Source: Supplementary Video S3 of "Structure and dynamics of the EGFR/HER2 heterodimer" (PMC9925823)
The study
The authors combine cryo-EM structures of the EGFR/HER2 receptor pair with live-cell imaging of single receptor molecules in human breast cancer cell lines, to learn how the two receptors assemble and behave at the plasma membrane.

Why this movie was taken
It is part of the basic description of how endogenous EGFR moves. SK-BR-3 cells, a line with very high HER2 expression, were genome-edited to add HaloTag to the C-terminus of their own EGFR and briefly labelled with JFX650-HaloTag ligand, so that only a sparse, random subset of EGFR is seen as white spots. TIRF microscopy images the plasma membrane. Top row: no EGF (-EGF); bottom row: 100 ng/mL EGF (+EGF). Left: fluorescence. Right: coloured lines are tracks from automatic spot detection and tracking; the meaning of the colours is not stated, and this side is blank at the start. Exposure is 30 ms per frame; the printed clock runs from 0 to 4500 ms. No scale bar is shown.

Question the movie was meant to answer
How do single EGFR molecules move at the plasma membrane of these cells, and does their movement differ with and without EGF?

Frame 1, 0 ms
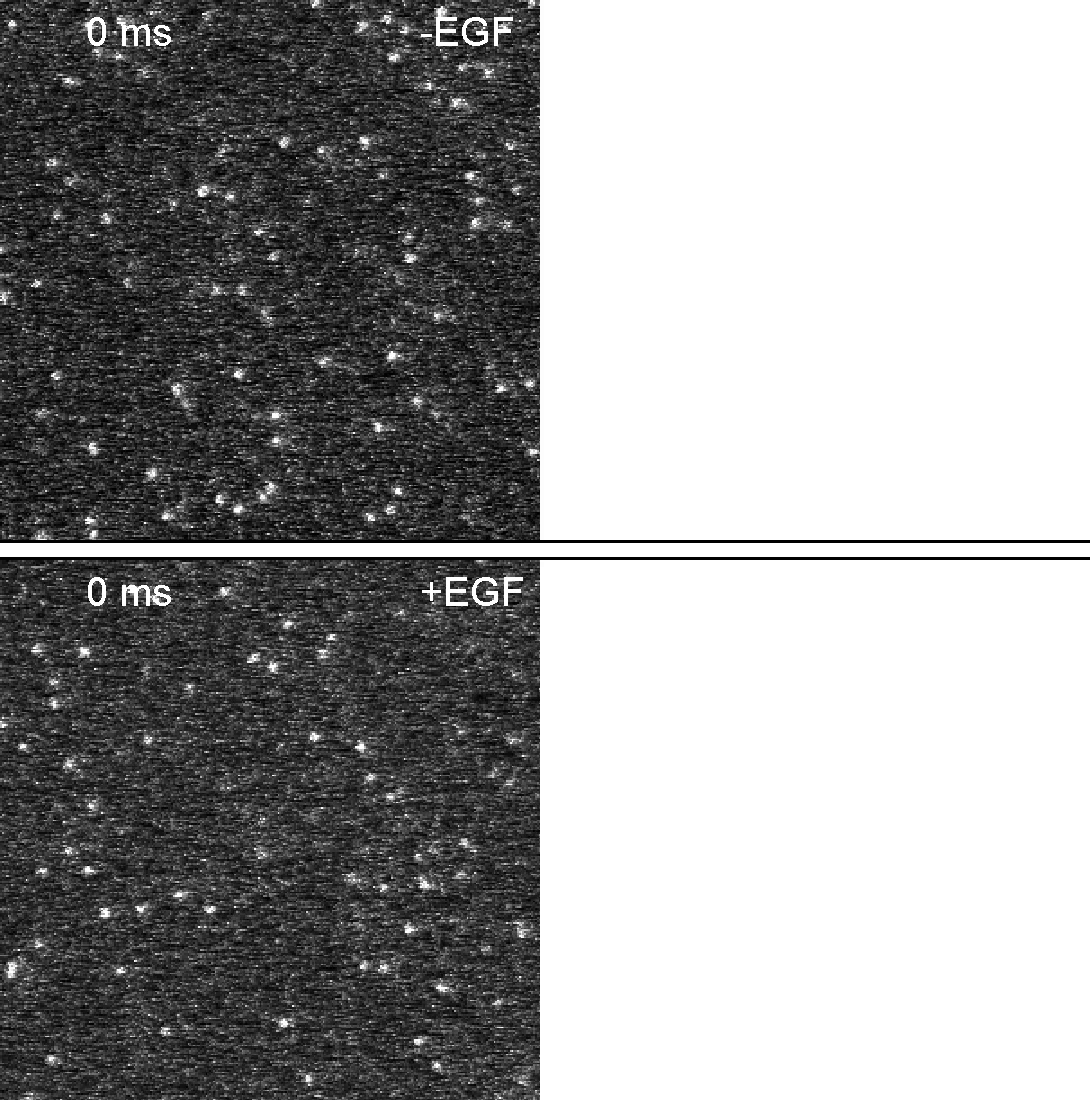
EGFR spans the plasma membrane, with its ligand-binding domains outside the cell and its kinase and tail, here carrying HaloTag, in the cytoplasm. In other work, EGF binding opens EGFR's extracellular region and exposes its dimerization arm. The receptor then pairs with another EGFR or with HER2, which has no known ligand and already holds an open shape, and the paired kinases phosphorylate the tails, which recruit adaptors and endocytic machinery. HER2 outnumbers EGFR roughly 25-fold on SK-BR-3 cells (PMC8623301), so it is probably a frequent partner, but it is unlabelled here, as is most EGFR.

The experiment asks whether EGF changes how EGFR diffuses. Free receptors should wander through the lipid bilayer, while receptors that are clustered, held by the cortical cytoskeleton or caught in clathrin-coated pits should slow or stay confined. Dimerization can itself slow these receptors: in other work, dimers of the relative ErbB3 moved about 40% slower than monomers, and about fourfold slower again after ligand (PMC7018998). Slowing alone would therefore not prove anchoring.

At time zero, EGFR lies scattered as separate spots across the membrane in both conditions, slightly denser without EGF and with no large patches under EGF. A few spots without EGF look smeared, perhaps receptors moving during the 30 ms exposure or close neighbours. One frame cannot reveal mobility, and a lone spot may still be a receptor with an unlabelled partner.

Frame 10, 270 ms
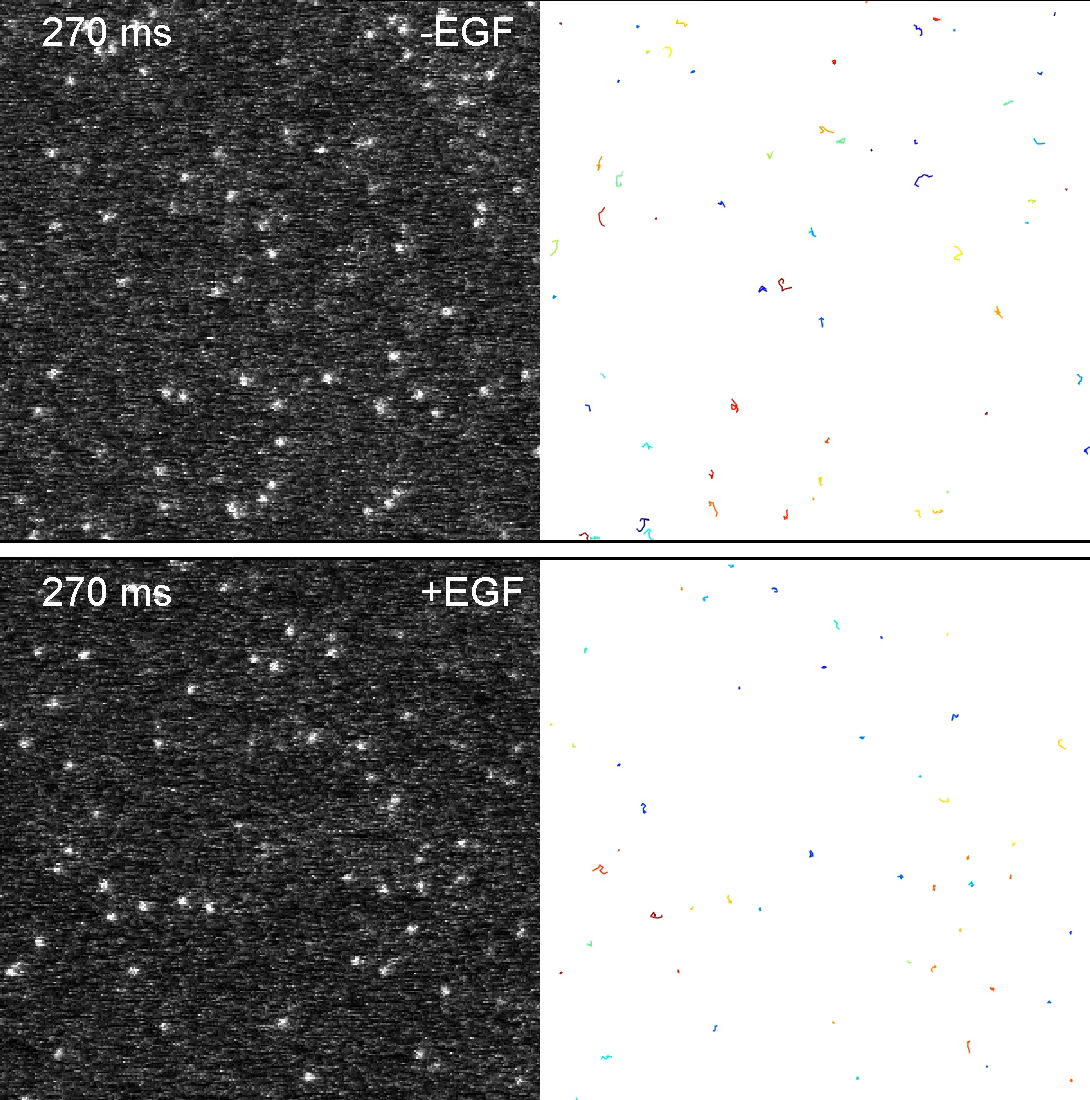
EGFR is diffusing in both conditions, but without EGF many receptors explore more membrane. Within 270 ms several of their tracks grow into hooks and loops, and their turning paths fit thermal wandering better than motor-driven transport. With EGF most tracks remain dots or tiny squiggles, and several receptors stay almost where they began, so they are held rather than merely tracked briefly. The populations overlap: some receptors barely move without EGF, and a few still wander with it.

EGF-bound EGFR has probably joined dimers or larger assemblies. Pairing can slow a receptor, but those that stay put are perhaps also held by adaptors, clathrin or the cortex. The partner, EGFR or HER2, cannot be told here. The smallest squiggles may be localization error, and this is one field per condition.

One smeared signal without EGF now shows as two nearby spots, favouring close neighbours at time zero; it does not prove that a dimer separated.

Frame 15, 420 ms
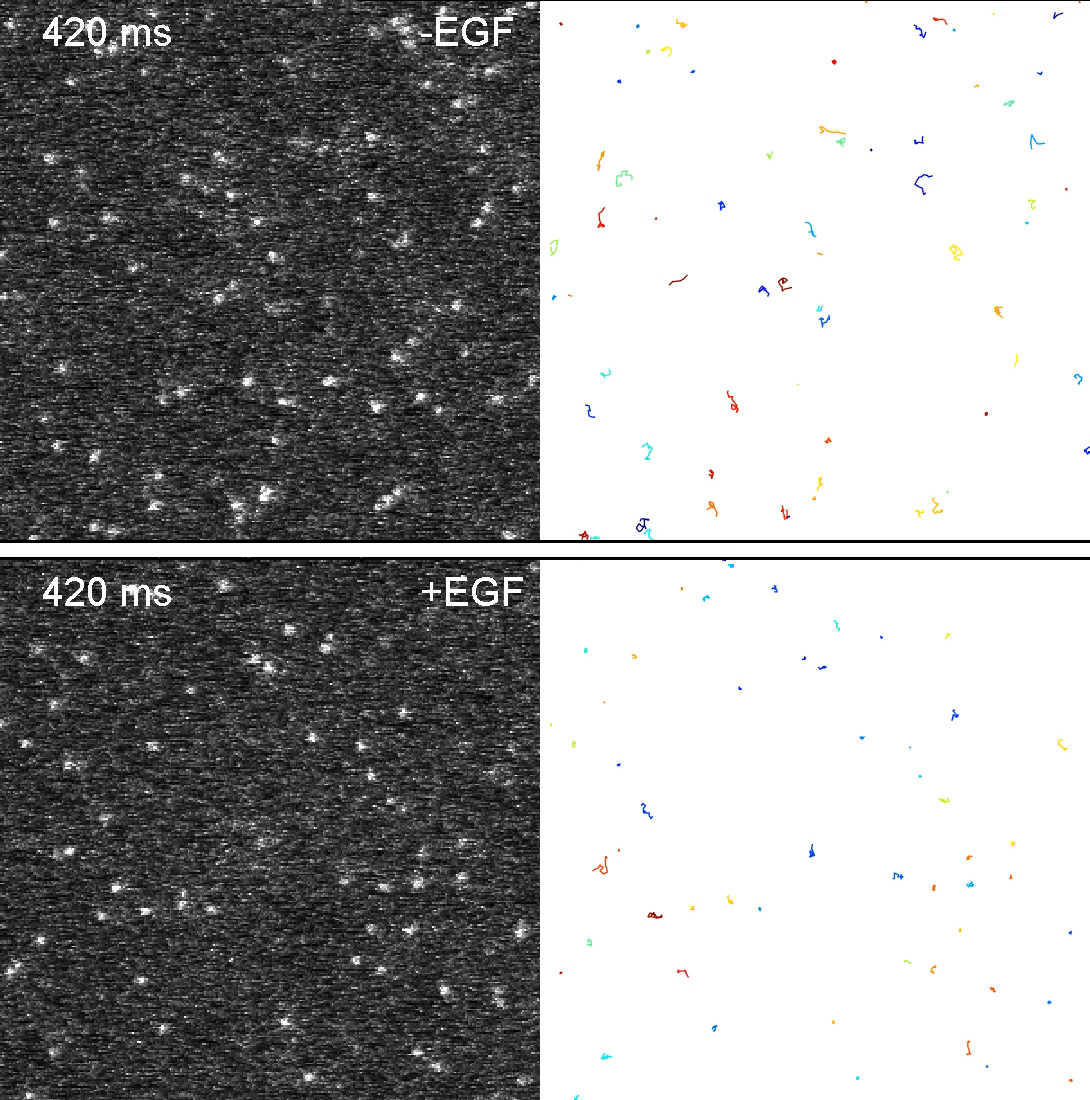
EGFR without EGF keeps exploring new membrane, while most EGFR with EGF stays confined. Without EGF, one receptor's track gains a nearly straight extension, a newly tracked receptor makes a similar run, and another folds back into a loop. Random walks can produce such short straight runs, so they are not evidence of transport. With EGF, several receptors still shine beside their dot-like tracks at both ends of the interval, so for these the lack of movement is real and not due to lost signal. A few others still wander, so EGF has not immobilised the whole population. The held receptors are probably in larger assemblies or at cortical or clathrin sites, none of which is labelled.

Without EGF, two neighbouring receptors approach until their signals blend into one brighter patch by about 360 ms, and they remain blended at 420 ms. They may have bound, but two receptors closer than the optical resolution would look the same.

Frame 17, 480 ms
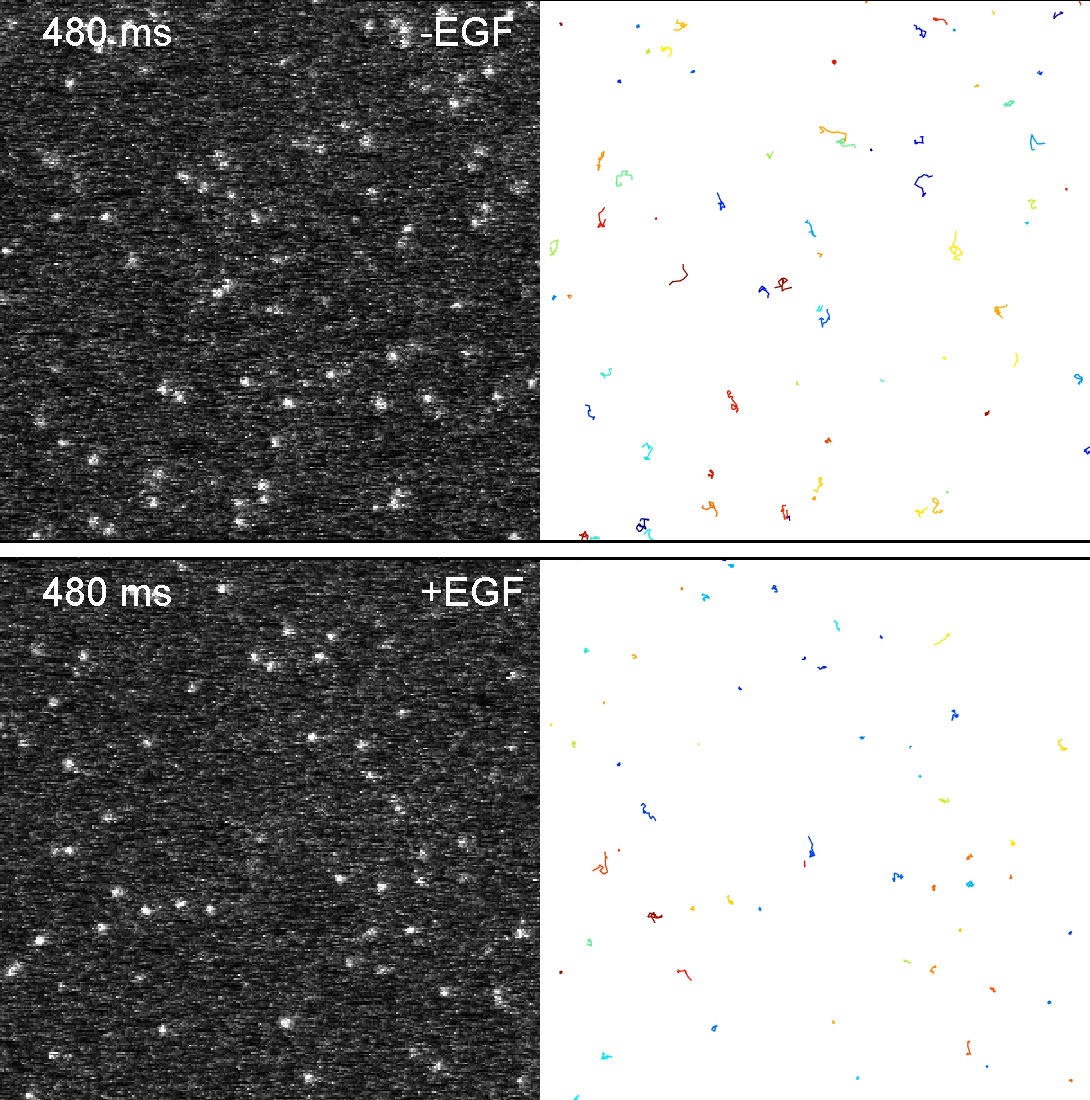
EGFR without EGF keeps diffusing and can leave a patch of membrane it has been exploring: one receptor that had looped over a small area now runs outward, and another turns its straight path into a hook. These switches suggest patchy obstacles, such as the cortical cytoskeleton, but chance in a random walk could also produce them.

EGFR encounters without EGF can be very brief. The blended patch low in the cell resolves into two spots again by 480 ms, and a pair near the middle merges at 450 ms and is separate 30 ms later. This weakens the case for a stable dimer in the earlier merger; near passes or fleeting contacts fit better.

With EGF, most EGFR still barely moves, but two receptors extend beyond their compact tracks. Their holding is probably reversible, although their signals are faint and a tracking mislink is possible.

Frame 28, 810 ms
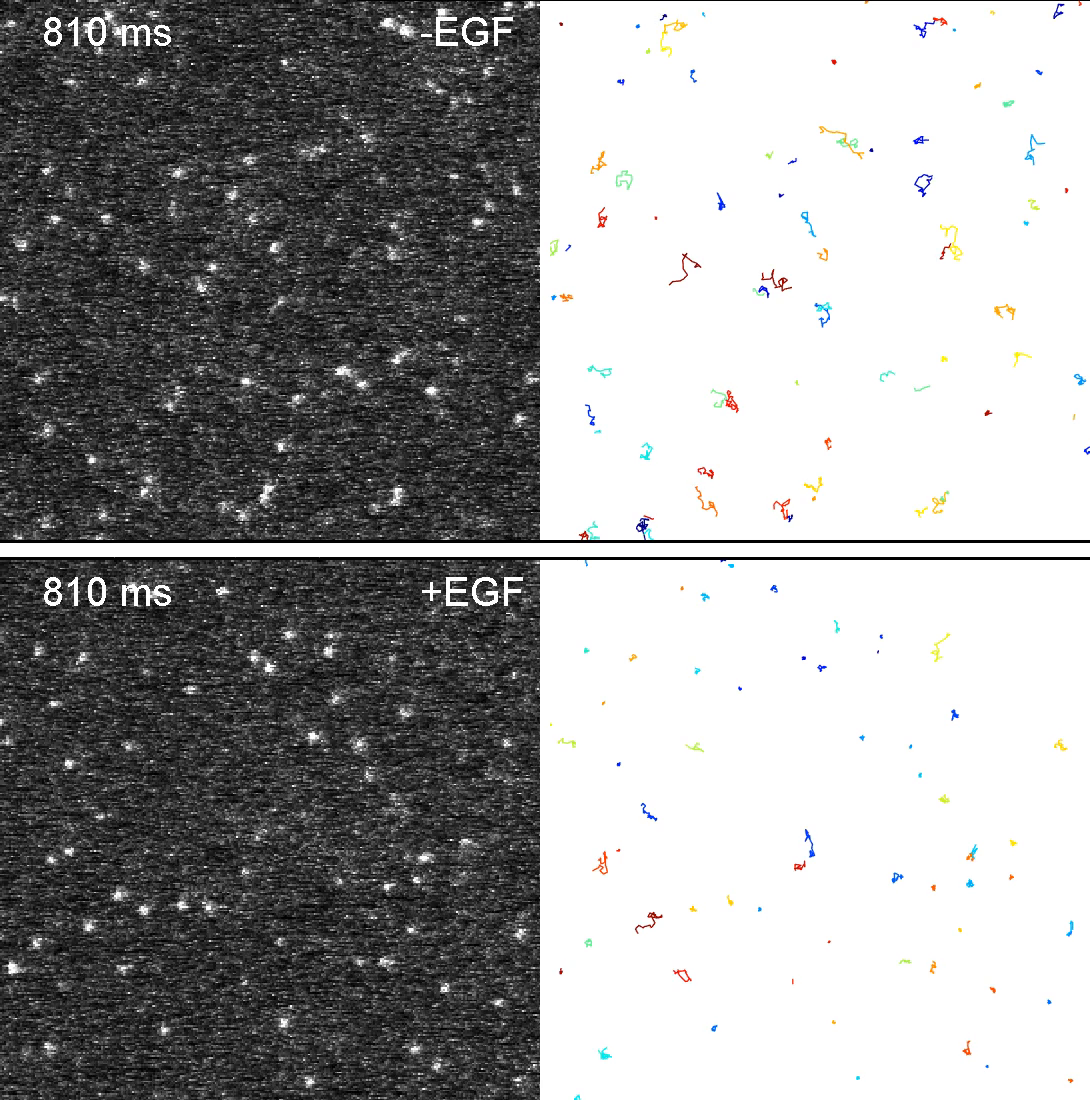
EGFR without EGF keeps diffusing, but much of its motion now revisits familiar membrane. Two arc-shaped tracks close into loops and others thicken into tangles, while a few receptors near the top extend well beyond their earlier paths. Random walks naturally retrace themselves, though loose corral-like confinement by the cortex could contribute.

The central pair without EGF stays together for over 300 ms, its signals repeatedly blending and resolving. This makes a single chance near pass less satisfying: the two receptors may share a small membrane domain or bind fleetingly and meet again, but chance re-encounters remain possible, and nothing here shows binding.

With EGF, several receptors, including three in a row mid-cell, still shine almost where they were at 480 ms, so holding lasts at least several hundred milliseconds. One compact neighbour of that row shifts outward, and its signal follows its track, so a mislink is less likely here. This strengthens the view that holding is partial or reversible.

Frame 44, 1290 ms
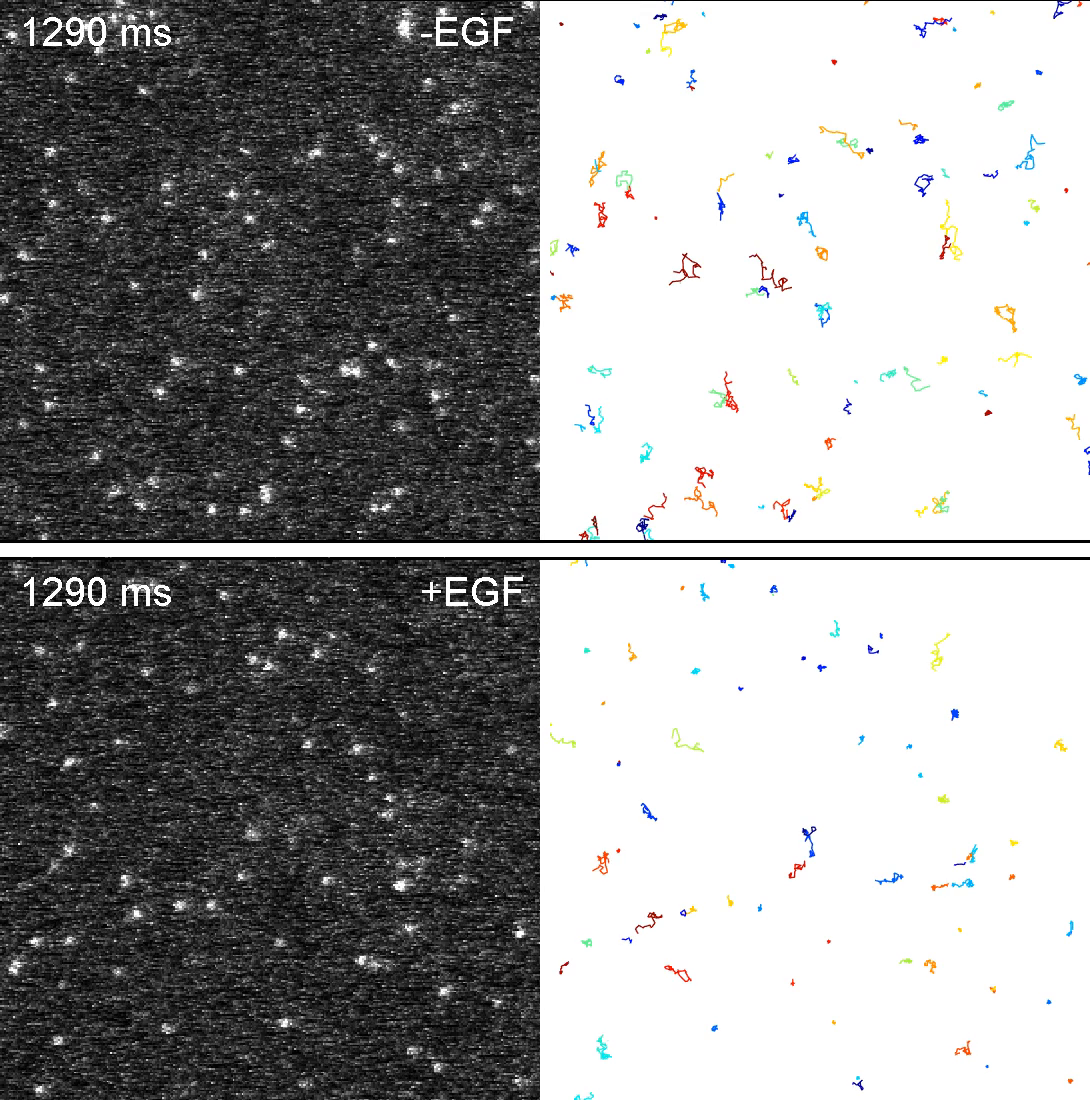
EGFR without EGF keeps exploring new membrane. Receptors leave compact tangles near the lower edge and mid-cell in new runs, while another closes a wide loop, so local revisiting does not mean lasting capture. A few tracks simply stop growing where no receptor signal remains; those receptors have probably bleached, blinked or escaped tracking rather than been arrested.

Close EGFR neighbours without EGF behave differently from one another. Two mid-cell receptors drift apart, whereas a pair below them closes its gap by about 1050 ms and nearly blends at 1290 ms. Chance diffusion, a shared membrane compartment or fleeting binding could explain this.

With EGF, several receptors, including two of the mid-cell row, hold position for another 480 ms, while the third shifts slightly. Near the row's far side, previously compact receptors begin to wander, and two tracks extend toward each other, with one bright spot between them. EGF therefore appears to favour confinement without locking EGFR in place; whether those two joined is unresolved.

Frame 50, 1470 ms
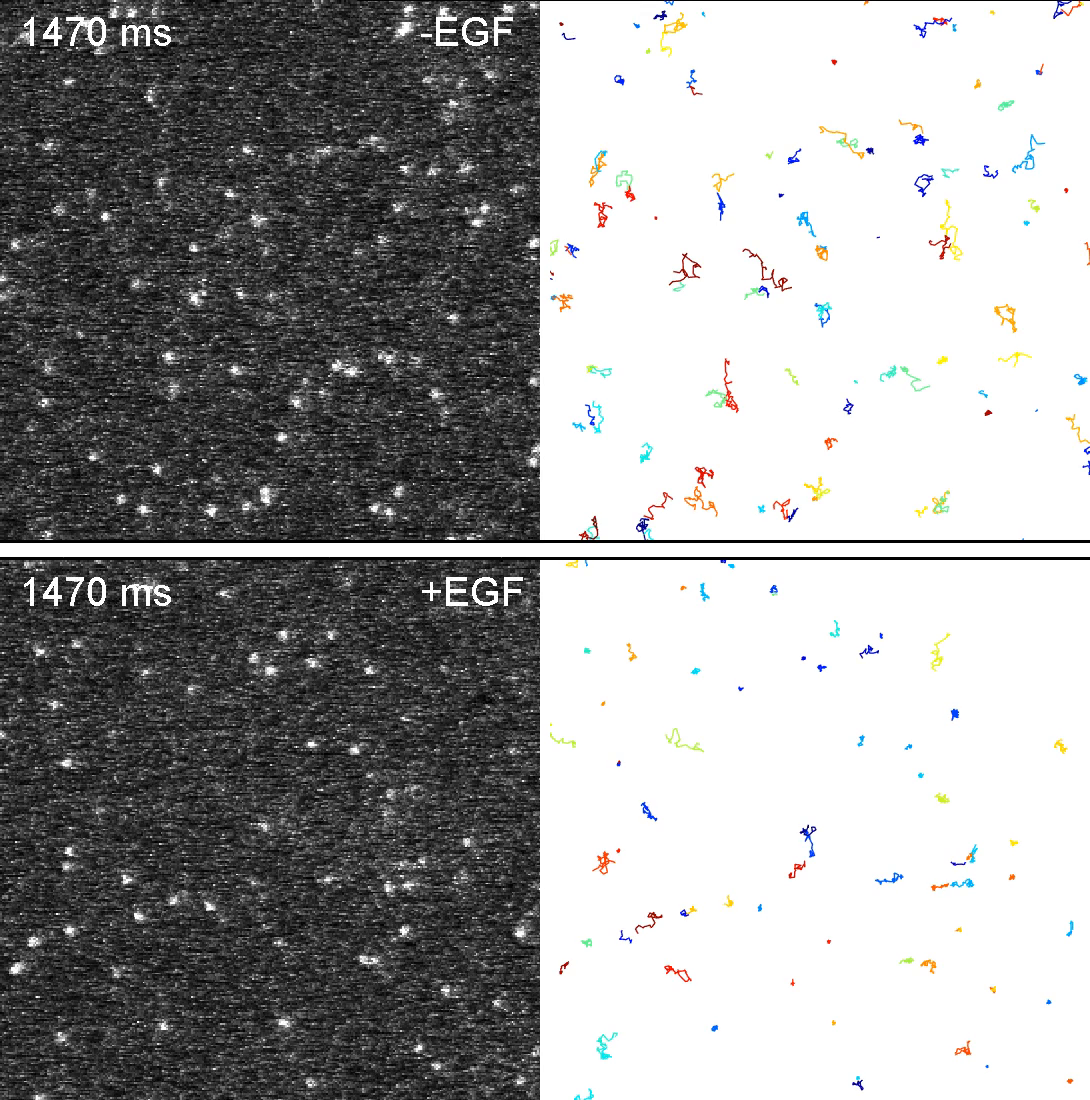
EGFR with EGF stays mostly confined, but the confinement acts on individual receptors rather than on whole patches of membrane. Near the top of this cell, several receptors keep their places while a close neighbour lengthens its track away from its earlier position. Selective anchoring or assembly of single receptors fits this better than a uniformly stiff membrane. In the mid-cell row, the outer two receptors hold still and the middle one shifts slightly.

The bright EGFR signal beyond that row breaks into two dimmer, adjacent spots by about 1410 ms, and these are still distinguishable at 1470 ms. The earlier brightness therefore probably came from overlapping receptors, and a lasting complex of those two looks less likely.

Without EGF, the nearly blended mid-cell pair also resolves again, and other receptors extend or fold their paths. Yet several receptors near the lower edge barely move over these 180 ms, so confinement does not require added EGF, although the cause of their holding is unseen.

